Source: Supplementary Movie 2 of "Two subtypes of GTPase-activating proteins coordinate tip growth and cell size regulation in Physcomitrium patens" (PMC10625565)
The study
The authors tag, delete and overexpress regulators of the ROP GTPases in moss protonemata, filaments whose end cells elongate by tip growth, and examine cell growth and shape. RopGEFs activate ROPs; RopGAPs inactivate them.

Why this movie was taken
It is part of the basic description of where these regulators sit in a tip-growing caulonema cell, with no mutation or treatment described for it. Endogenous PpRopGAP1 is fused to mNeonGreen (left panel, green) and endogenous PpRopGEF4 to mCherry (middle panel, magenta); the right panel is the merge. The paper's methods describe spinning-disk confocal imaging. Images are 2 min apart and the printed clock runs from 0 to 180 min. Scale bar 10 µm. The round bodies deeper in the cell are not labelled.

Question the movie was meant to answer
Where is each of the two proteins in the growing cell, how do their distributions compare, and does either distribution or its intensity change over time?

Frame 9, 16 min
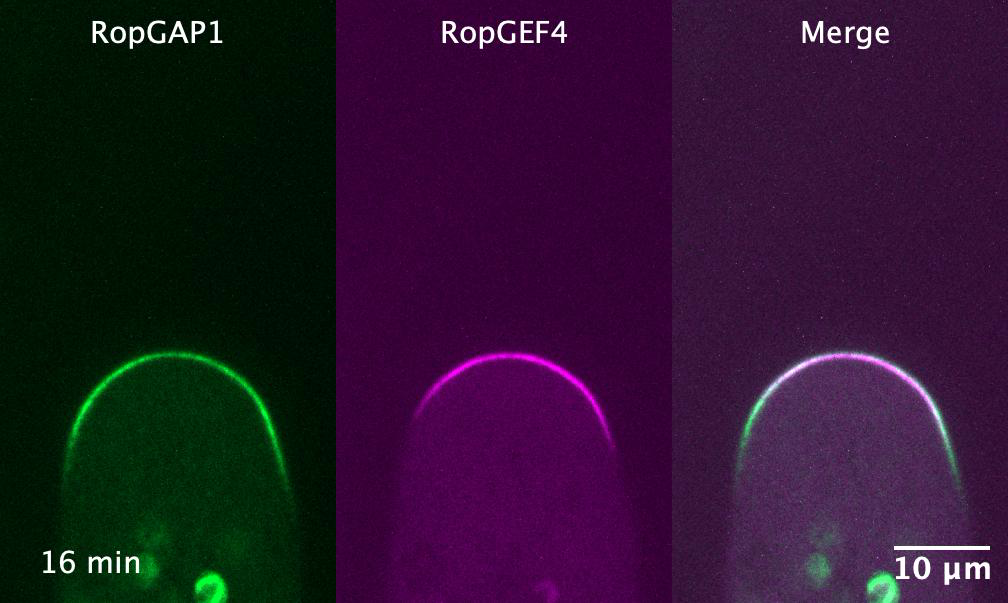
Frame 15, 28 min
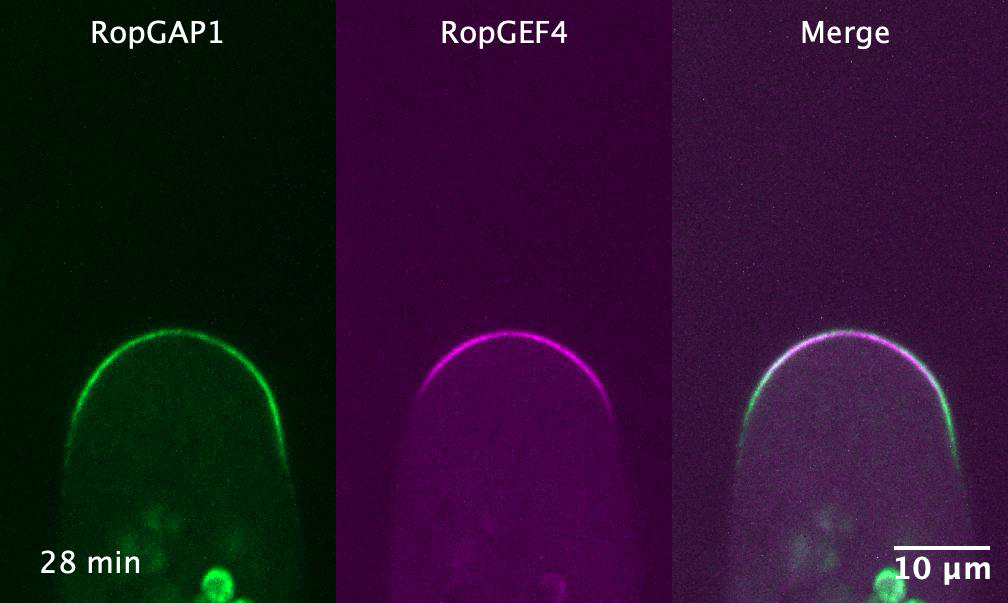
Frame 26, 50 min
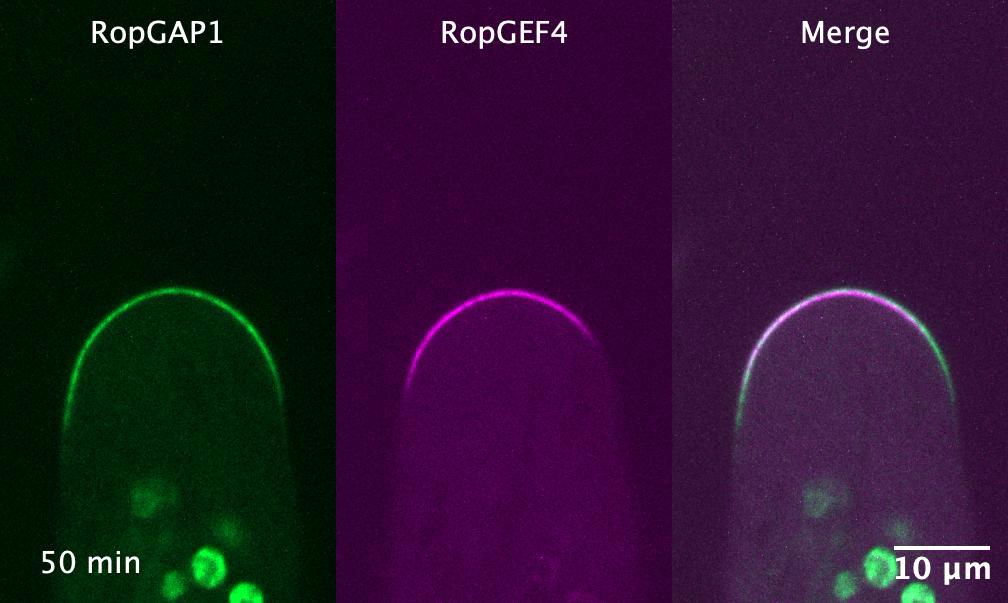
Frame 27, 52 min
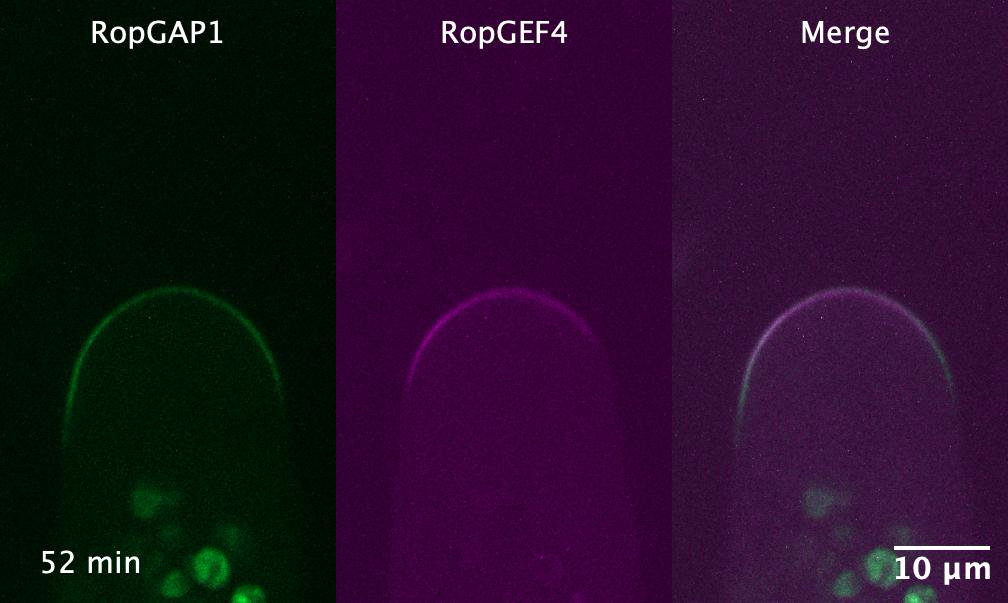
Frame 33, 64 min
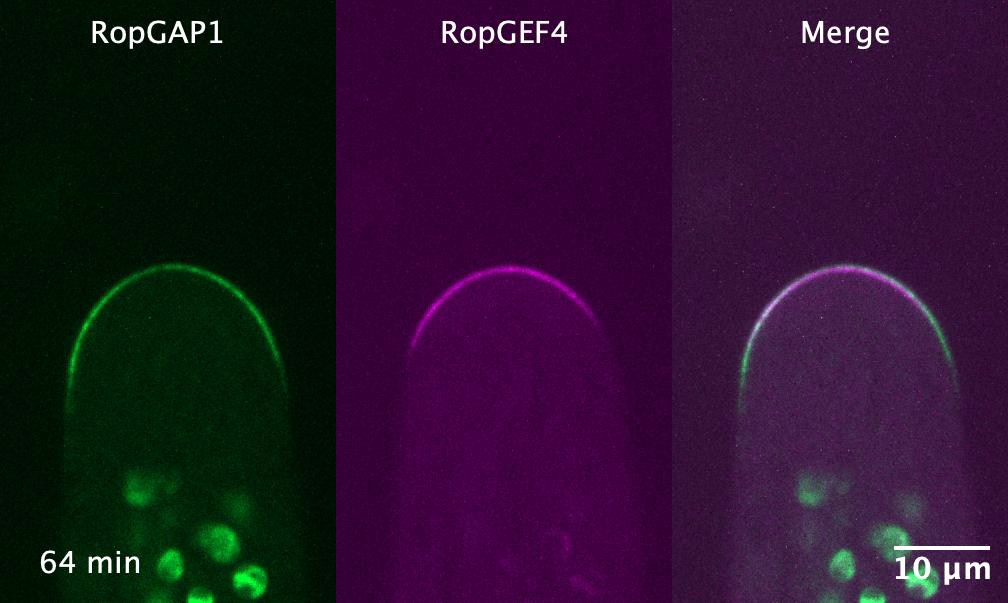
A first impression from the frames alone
The polarity cap wanders on a roughly one-hour timescale, about the time the tip needs to grow one dome radius. Seen: RopGEF4 leans right near 16 min, left near 50, very slightly right near 80, left near 114-116, is almost centred near 142-148, and leans left again from about 160. Left extremes are therefore about 50-65 min apart and right or central states about 65 min apart. At about 11 µm per hour, one such interval adds about 9-12 µm of tip, close to the radius of this 22-25 µm wide cell and to the depth of the RopGEF4 cap. Inference: the wander may be set by the time needed to replace the dome's membrane and wall, for example through geometry-dependent feedback, rather than by fast GTPase chemistry. Fewer than three cycles in one cell and one optical plane cannot prove a period; slow random wander remains possible.

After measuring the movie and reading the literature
Moss growth cap sways; inhibitor zone trails behind
In one growing moss cell filmed for three hours, the patch of activator protein at the tip slid left and right two to three times, and the outer part of the inhibitor zone followed several minutes later.

The claim that growth sets the timing cannot be tested here. It needs many tips of different size and speed; there is one cell, and the only other usable tip (Movie 1) shows no hourly cycle.

A moss caulonema tip grows under a cap of RopGEF4, which activates ROP GTPases, inside a wider zone of RopGAP1, which inactivates them. The first reader saw this cap lean from side to side about once an hour.

The motion is real in this cell. Tracing the dome in all frames shows the RopGEF4 centroid moving between +1.7 and -3.3 µm, against about 0.2 µm of noise, with turns at 16, 52, 78, 114, 134 and 164 min. Both edges move and the width stays constant, so the cap slides as a unit. Refocusing and the choice of reference point do not explain it.

A true period is unproven. The spectrum peaks at 60 min, which simple red noise rarely produces. Smoother random motion reaches the same spectral peak in up to 9% of runs, though the same autocorrelation in only about 1%. The swings shrink, and there are fewer than three cycles.

The RopGAP1 zone trails. Its best lag is 8 min, and it turns later than RopGEF4 at 5 of 5 matched turning points; a sixth has no match. A zero-lag follower with matched noise imitates this in 0.1-3.3% of runs. But the lag ranges from 2 to 14 min between thirds of the movie and disappears when RopGAP1 is measured only within 14 µm of the apex. What trails is the outer zone. It could be late recruitment, as the paper measures in ectopic domains (Fig. 2f) and draws in its model (Fig. 10), or RopGAP1 left behind on the flanks. The movie cannot separate these.

The growth-clock idea rests on one coincidence: radius divided by speed is about 60 min. Movie 1 would predict about 27-40 min and shows only one slow turn, a weak counterexample because its RopGAP1 signal is noisy. Movie 3 appears to be the same recording; Movies 5 and 6 do not test it.

The paper mentions signal oscillation in the apical low-intensity zone and RopGAP1 reorienting as growth turns. In the figures and passages I viewed it does not report sideways cap motion over time or a lag at a growing tip. Lily pollen offers distance-set oscillation on a scale of seconds. I class this as a new case of a known kind: a wander and a protein order seen in one cell, with period and cause untested.

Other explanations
1. Growth-geometry clock (the reader's): 15%. For: radius/speed (about 60 min) equals the spacing. Against: one cell yields one coincidence. In Movie 1, radius about 6.0 µm with speed 9 µm/h or 13 µm/h along the curved path predicts about 27-40 min; none appears. That test is weak: RopGAP1 is noisy and the cell turns strongly.
2. Slow random wander with a restoring force: 40%. For: overdamped noise matches the spectral peak in up to 9% of runs; swings shrink; Movie 1 has no cycle. Against: autocorrelation p about 0.01.
3. Three-dimensional precession seen in one plane: 15%. Against: constant width, and after 64 min intensity in near-phase with the left lean (r = 0.7 at 2 min) rather than in quadrature. Needs z-stacks; not excluded.
4. Steering or directional correction: cap position leads lateral tip velocity by 10 min, r = 0.48, p = 0.094. Unproven.
5. Artefact: under 5%. Refocus steps at 22 and 52 min do not create the motion; re-referencing to the geometric apex gives r = 0.995.
6. For the lag: membrane carriage or slow unbinding of RopGAP1 on the flanks. Favoured or at least equal, since the lag depends on the outer 16-20 µm.

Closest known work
Nearest: PMC10625565 (source, opened). Same proteins; reports apical intensity oscillation, RopGAP1 reorientation with growth direction, RopGAP1 arriving after RopGEF4 in ectopic domains, and a GEF-first model. Left as new: hour-scale sideways movement of the standing RopGEF4 cap, and trailing of the outer RopGAP1 zone, in one cell.
PMC6092427 (opened, passages): lily pollen growth speed oscillates with a wavelength (6.3 µm) steadier than its period (39 s); precedent for distance-set timing, but axial speed and seconds.
PMC4107278 (opened, passages): transverse oscillations of a tobacco pollen tube tip; seconds, outline only.
PMC6473103 (opened, passages): endogenous PpROP-GEF4 at the moss apex; no wander found.
PMC2684639 (opened, passages): apical actin in moss caulonema; no cap wander found.
Abstract only: PMC7464287 (fission yeast Cdc42 oscillation model with GEF and GAP feedback); PMC9175011 and PMC6030205 (ROP1 feedback and lateral confinement in pollen tubes).

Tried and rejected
Results against or not supporting my reading:
- Lag by centroid window: none at 10-14 µm (best -14, -14 and 24 min); +10, +8 and +8 min at 16, 18 and 20 µm. The 4-14 µm asymmetry index also gave no clear lag.
- Lag by thirds: 6, 2 and 14 min. Left-edge lag only 2-6 min; right edge at 0.6 cut-off r = 0.36.
- The sixth turning point has no RopGAP1 match.
- The phase-randomised p = 0.034 tests the strength of the correlation, not that the lag differs from zero; the zero-lag simulation does that.
- Movie 1: no 27-60 min cycle; RopGAP1 noise 0.85 of SD 1.42 µm.
- Movie 6 patch: spoiled by chloroplasts.
- Steering: p = 0.094. Growth-speed coupling: none.
- Smoother noise matches the spectral peak in up to 9% of runs.
- The left RopGAP1 edge in a check hit its search limit; redone in a check.
Supporting extras: velocity lag +8 min (r = 0.82); undetrended lag +10 min (r = 0.91); RopGAP1 apical dip follows at +12 min (r = 0.63).

